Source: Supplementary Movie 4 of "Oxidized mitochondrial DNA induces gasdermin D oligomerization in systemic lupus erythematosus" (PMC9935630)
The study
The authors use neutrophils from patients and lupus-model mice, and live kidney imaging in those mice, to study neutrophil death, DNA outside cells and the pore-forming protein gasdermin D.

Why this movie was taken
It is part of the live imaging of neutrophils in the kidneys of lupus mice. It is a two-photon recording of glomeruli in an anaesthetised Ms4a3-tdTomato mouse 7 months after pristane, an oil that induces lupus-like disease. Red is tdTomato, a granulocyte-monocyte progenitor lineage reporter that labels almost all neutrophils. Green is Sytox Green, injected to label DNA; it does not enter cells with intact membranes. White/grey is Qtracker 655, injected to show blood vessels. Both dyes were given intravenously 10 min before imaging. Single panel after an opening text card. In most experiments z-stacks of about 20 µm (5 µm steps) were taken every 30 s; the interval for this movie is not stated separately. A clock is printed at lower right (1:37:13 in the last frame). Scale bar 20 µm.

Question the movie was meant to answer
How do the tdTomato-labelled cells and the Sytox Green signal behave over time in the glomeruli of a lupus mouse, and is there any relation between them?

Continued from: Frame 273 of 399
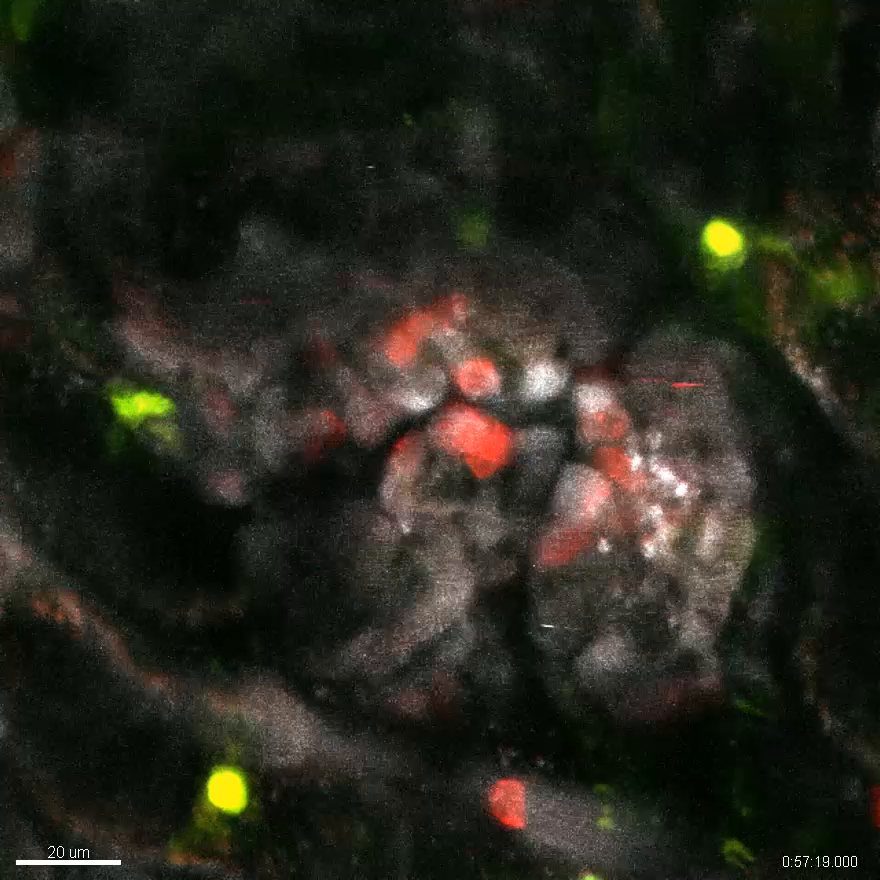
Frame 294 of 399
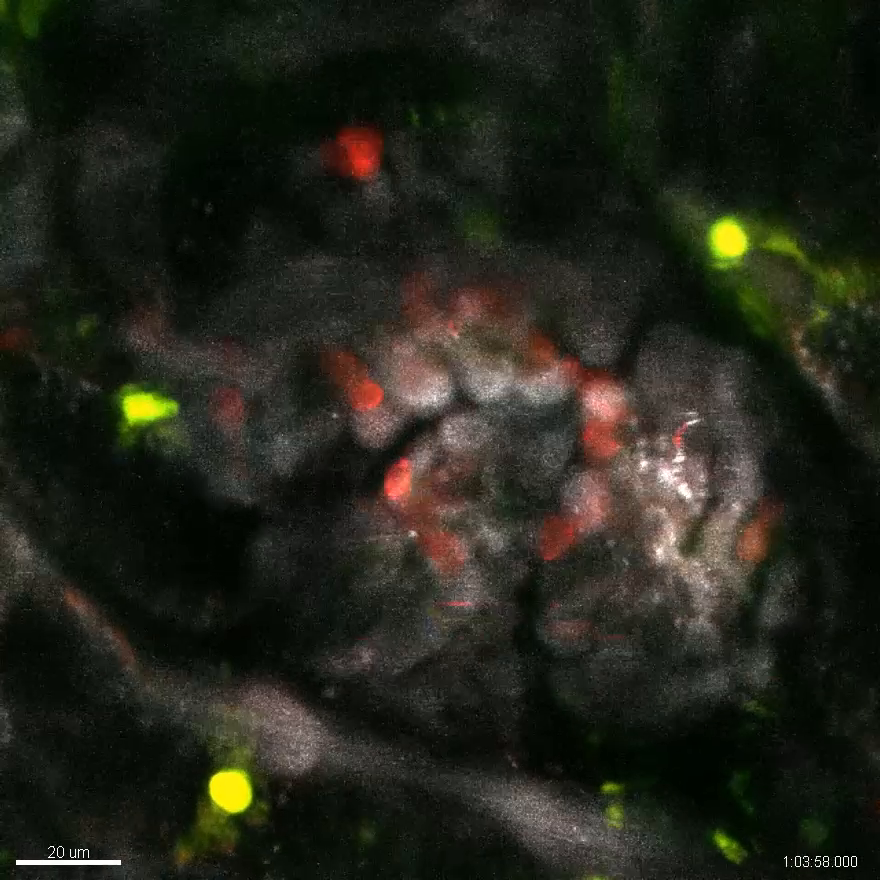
The extracellular-looking Sytox network outside the tuft keeps intensifying while the glomerulus trades neutrophils at the same capillary sites. The strand by the right-hand body, already present at 57:19, brightens along its whole length, and fainter signal now rings the small vessel beside it. This is a gradual continuation of the rise since about 40 minutes with the local anatomy in register, so drift is a poor explanation. Extracellular DNA and dye accumulating in perivascular or tubular material remain possible. Its tdTomato-channel signal is no more than spillover predicts, so its cell of origin is unknown.

The central angular mass shrinks to one cell by 58:35 and is gone by 1:00:29, so it was probably two packed cells leaving in turn. The mid-arch cell leaves by 59:32 and Qtracker reoccupies its place. Another tdTomato cell lodges above the arch's right side, shifts to its right end by 1:03:01, then thins toward the adjoining right-central loop, suggesting crawling between them. At the lower end of that loop, tdTomato signal forms a long hook by 1:02:04 and is compact again by 1:03:58, from one cell reshaping or another passing. The cell in the vessel below has left by 59:32.

Vacated sites show no Sytox.

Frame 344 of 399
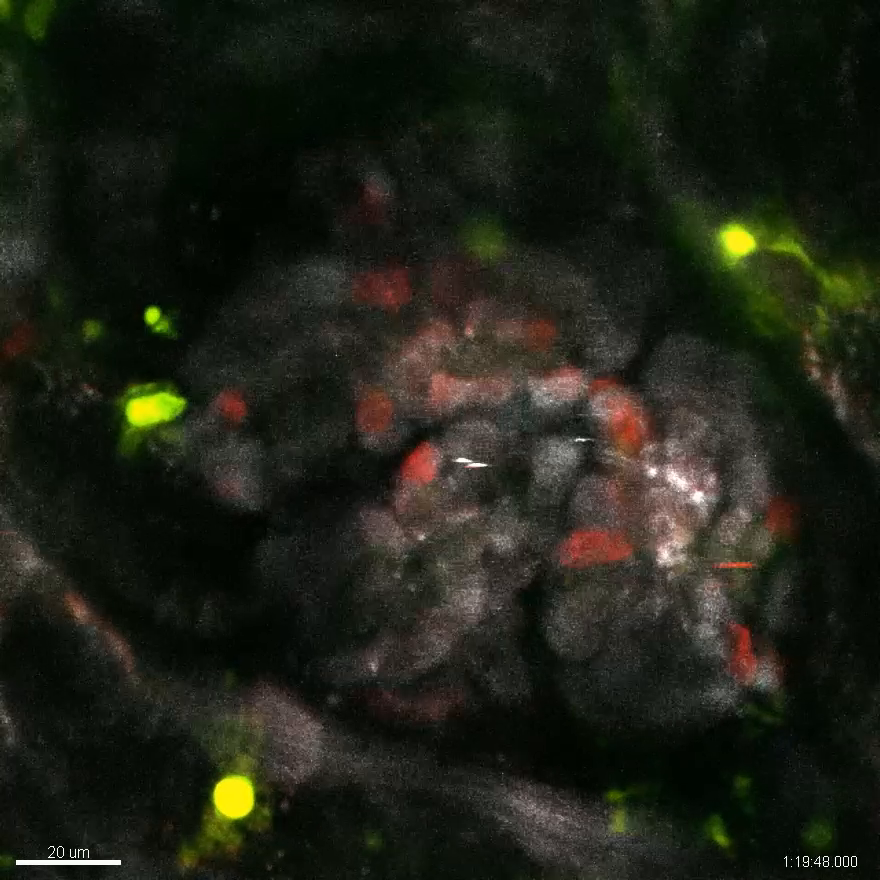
Sytox-positive bodies now flash through the tuft, and the network outside it reaches its full extent. At 1:11:15 a body about 6 µm across appears in the lower left lobe in one frame only. At 1:18:13 a round body about 4.5 µm across appears in the right lobe where a tdTomato cell sat 38 s earlier; it deforms by 1:18:32 and is gone by 1:18:51. Both carry more tdTomato signal than spillover predicts, so they are probably leaky myeloid cells or fragments carried by flow. Local lysis is not shown, and nothing spreads from them.

Outside the tuft, the strand, tubule-side patch and perivascular signal together span over 30 µm by about 1:10 and then level off. A Sytox speck at the tuft's left, first seen near 1:15:22, is a lobed body 4–5 µm across by 1:19:48, without a clear tdTomato partner.

The left-central site refills by 1:06:49, keeps a reshaping Sytox-negative cell until about 1:14:06, empties by 1:14:44 and holds another at 1:19:48. The cells at the arch–right-central junction have left by 1:06:30, and another caps that loop at 1:17:16, then stretches down it by 1:19:48, fitting crawling in a perfused lumen. Fast streaks show flow continues.

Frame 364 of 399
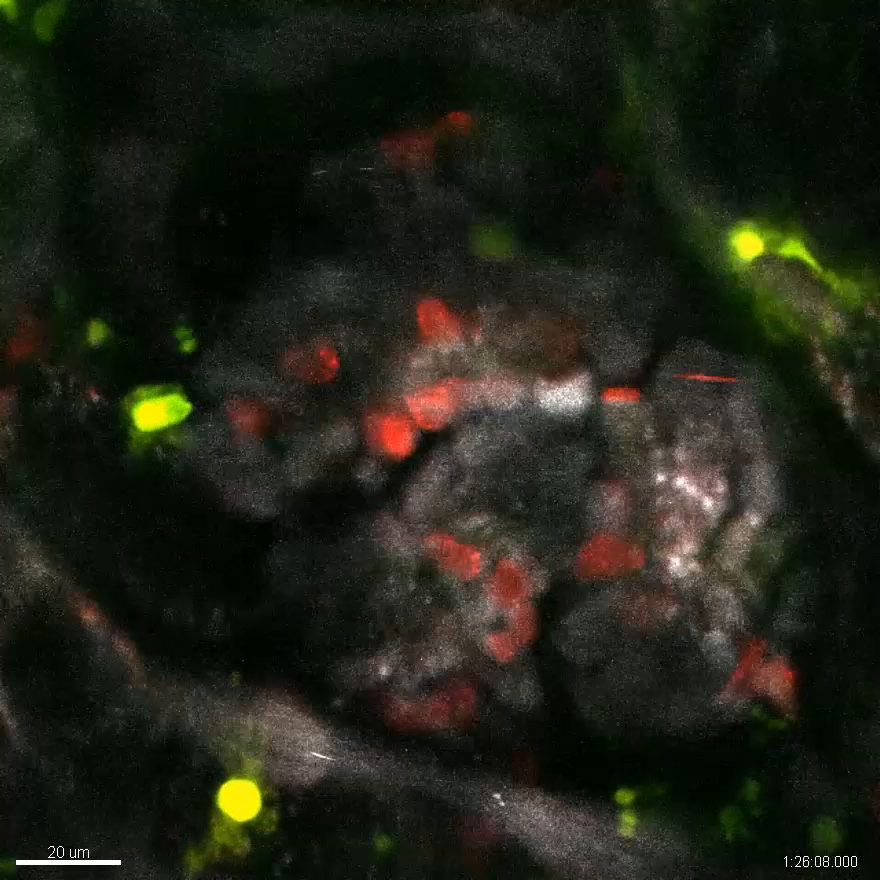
The glomerulus again trades neutrophils one site at a time, with no labelled cell visibly rupturing. The left-central cell seen at 1:19:48 has left by 1:20:45, a stay of about a minute, and the cell capping the right-central loop has gone by 1:22:01, both without Sytox. The lower end of that loop also empties by 1:22:01 and is refilled within a minute, so the long hold I read there was probably partly serial occupancy, unless focus shifted.

A large tdTomato cell lodges left of the arch from 1:22:39 to 1:25:30. By 1:26:08 two smaller bodies lie there, one at the arch's mouth, from a packed pair separating or a new arrival. Cells also line up along the cleft-side capillary by 1:25:11, probably crawling or queued, while fast streaks show flow elsewhere.

The Sytox network by the right-hand vessel keeps its shape and brightness, so its growth has stopped. The lobed Sytox body beside the tuft dims, shrinks and changes shape after 1:20:45, which fits small mobile fragments, though focus could contribute. A streak at 1:25:11, both Sytox- and tdTomato-positive, may be a leaky cell or debris in transit.

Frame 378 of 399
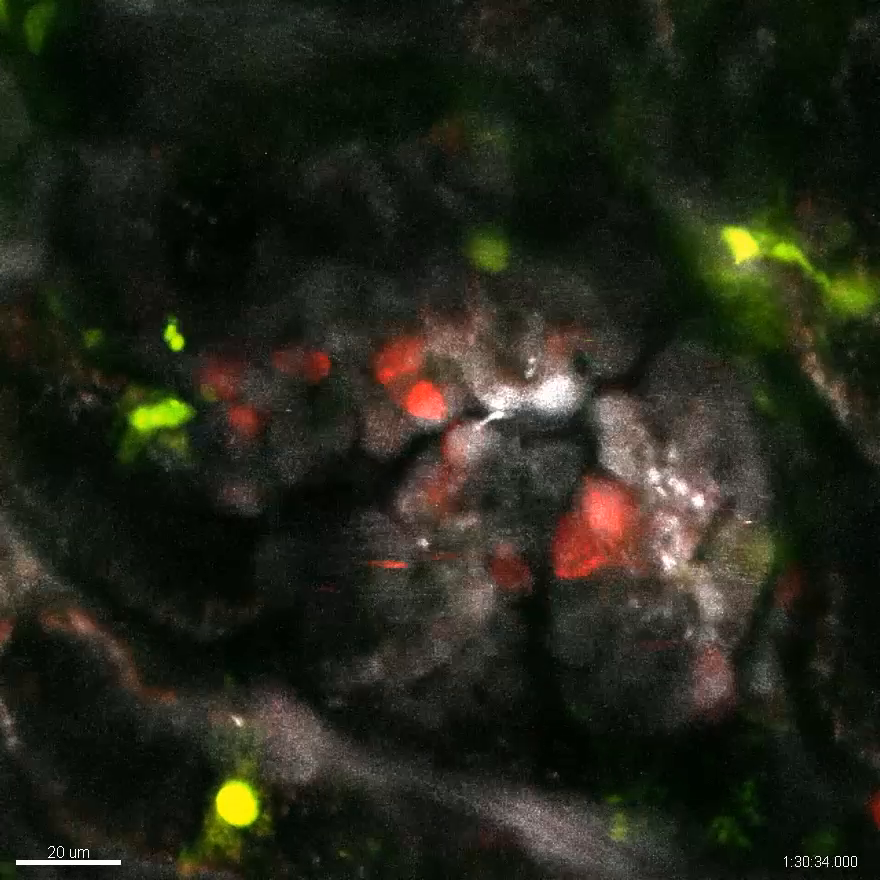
The glomerulus redistributes its neutrophils: the lower cleft-side capillary empties while the right-central loop packs. The queued tdTomato cells become a thin chain toward the lower margin by 1:28:21, as if filing through, and only one cleft cell remains by 1:30:34. A rounded cell lodges above the right-central occupant by 1:27:43 and stays, while the lower cell reshapes against it, probably adhesion or crowding. Streaks in neighbouring loops show that flow continues.

As cells at the arch's left end shift, Qtracker refills that end, and by 1:30:34 a thin bright thread trails from the pool, perhaps plasma or tracker aggregate in a narrowed lumen.

The left Sytox body dims and becomes irregular, its tdTomato-channel signal falling in proportion as spillover would, while the lobed speck rebrightens. These short-term changes at separate sites could reflect small focus shifts. The strand and perivascular network by the right-hand vessel persist at their plateau, so this is a stable structure rather than a passing flicker. No retained tdTomato cell gains Sytox.

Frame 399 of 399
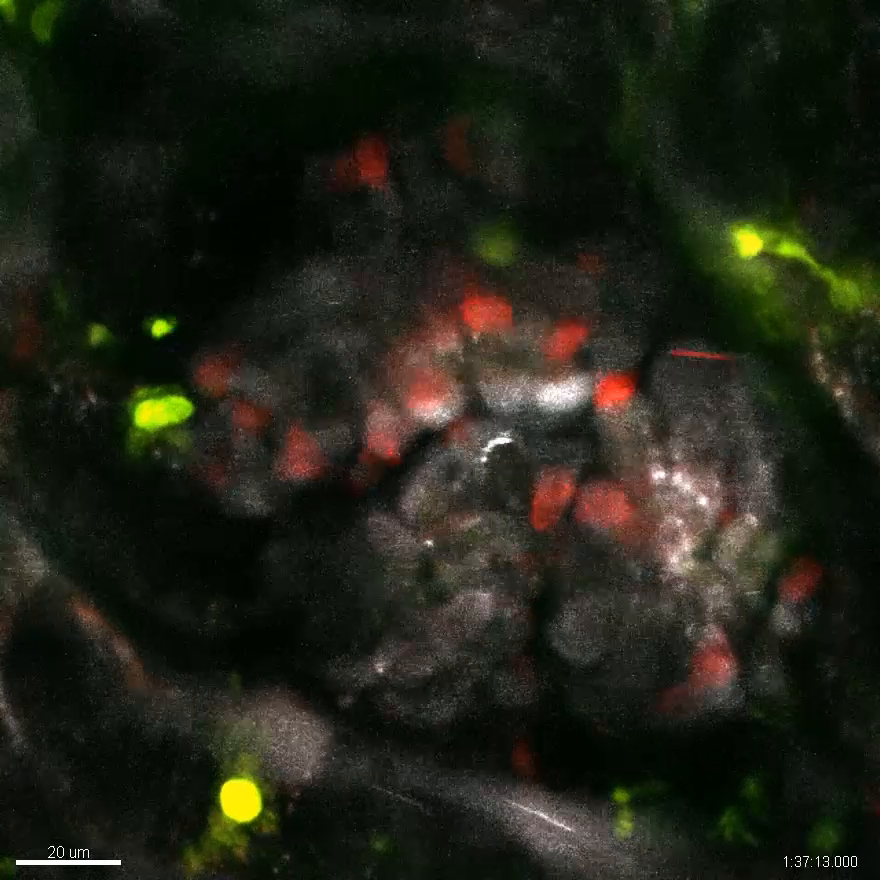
The glomerulus ends the recording still exchanging neutrophils through perfused capillaries. The packed right-central pair separates by 1:32:47. An elongated tdTomato cell then holds in the neighbouring central loop to the end, while others come and go at the original site. Another lodges at the top of the tuft from 1:34:22, and by 1:37:13 cells also flank the arch's right end; streaks show flow continues.

A compact Sytox body, about 4 µm across, appears low in the right lobe at 1:33:25, where a tdTomato cell lay 19 s before, and holds until 1:35:19 beside tdTomato signal that outlasts it. This is the closest pairing in the movie, but labelled cells often use that spot, the body's own tdTomato signal is only what spillover predicts, and no mesh spreads. A dying cell or a lodged DNA-bearing fragment would both fit.

The speck by the tuft breaks into several bodies and becomes compact again, fitting mobile fragments or focus shifts. The thread below the arch persists as the pool separates, favouring a tracker aggregate over plasma. Beside the right-hand vessel the Sytox strand and network remain to the end. Retention is clear and extended Sytox signal is clear, but release from a labelled neutrophil inside the tuft is not shown.

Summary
The glomerulus filters blood through narrow, branching capillaries, where passing neutrophils can pause, adhere and crawl. In uninflamed mice adherent neutrophils stay about 3.5 minutes and monocytes about 17, and acute immune-complex deposition prolongs both (PMC10909409). Here about ten tdTomato cells, probably mostly neutrophils, occupied a perfused tuft from the start. They gathered centrally by 4:45, and many left by 8:33. A few sites, notably the right-central loop, stayed occupied for tens of minutes, by held or replaced cells, while others streaked past. The upper arching capillary alternated between bright Qtracker and cells: packed by 35:47, plasma-filled at 45:55, mostly plasma at 1:37:13. Several cells stretched along lumens, fitting crawling. Labelled cells were still numerous at the end.

Sytox behaved differently. Compact bodies persisted at the tuft's left margin and beside a vessel beyond its right edge, and a third below the tuft brightened between about 15 and 30 minutes and then gained a spreading fringe. From about 40 minutes a strand and perivascular network emerged by the right-hand body, levelling off after about 1:10. Small Sytox bodies came and went inside the tuft, including at 1:11:15, 1:18:13 and 1:33:25.

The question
Partly. The tdTomato cells are retained, crawl and exchange within perfused capillaries (4:45, 35:47, 1:19:48, 1:37:13), and no tracked cell visibly lysed. The mesh-like Sytox is the network by the right-hand vessel: nearly absent at 4:45 and 24:04, faint by about 40 minutes, joined to the body by 49 minutes and over 30 µm across by 1:10. The surrounding anatomy stays in register meanwhile, so it is a real gradual change rather than steady focus drift. It lies outside the tuft, and its tdTomato-channel signal is no more than spillover predicts, so a neutrophil source is not shown. The intraglomerular link is weaker but present: brief Sytox bodies at 48:08, 1:11:15 and 1:18:13 carried extra tdTomato signal, and those at 1:18:13 and 1:33:25 appeared where a labelled cell had just been. They are probably leaky myeloid cells or fragments, mostly in transit. The movie neither establishes nor excludes neutrophil DNA release within the glomerulus.

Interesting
First, the network brightens in place, the tubule-side patch leading, rather than lengthening from the right-hand body, which dims by about a fifth but does not clearly shrink. The fringe below the tuft grows over an overlapping period. DNA could be spreading from dead cells along perivascular spaces, or dye could be slowly reaching existing DNA, perhaps helped by imaging injury. Confidence is high that the change is real, low on cause. Late Sytox injection, DNase during imaging, unexposed fields, and staining for citrullinated histone and elastase would test it.

Second, the same capillary sites are repeatedly vacated and refilled. Local adhesion molecules, immune complexes or simply narrow lumens could create these niches, and the longest holds could be labelled monocytes. Confidence is moderate for reuse and low for cause. Adding anti-Ly6G, comparing control mice, and blocking Mac-1 or Fc receptors, with later mapping of IgG and lumen width, would separate these.

Third, bright Qtracker puncta accumulate in the right lobe during the first 25 minutes and stay to the end while neighbouring cells change. Phagocytic or endothelial uptake, mesangial trapping or microthrombi could explain them. Confidence is moderate that they are fixed, low on identity. Platelet labelling, an inert dextran and electron microscopy would help.

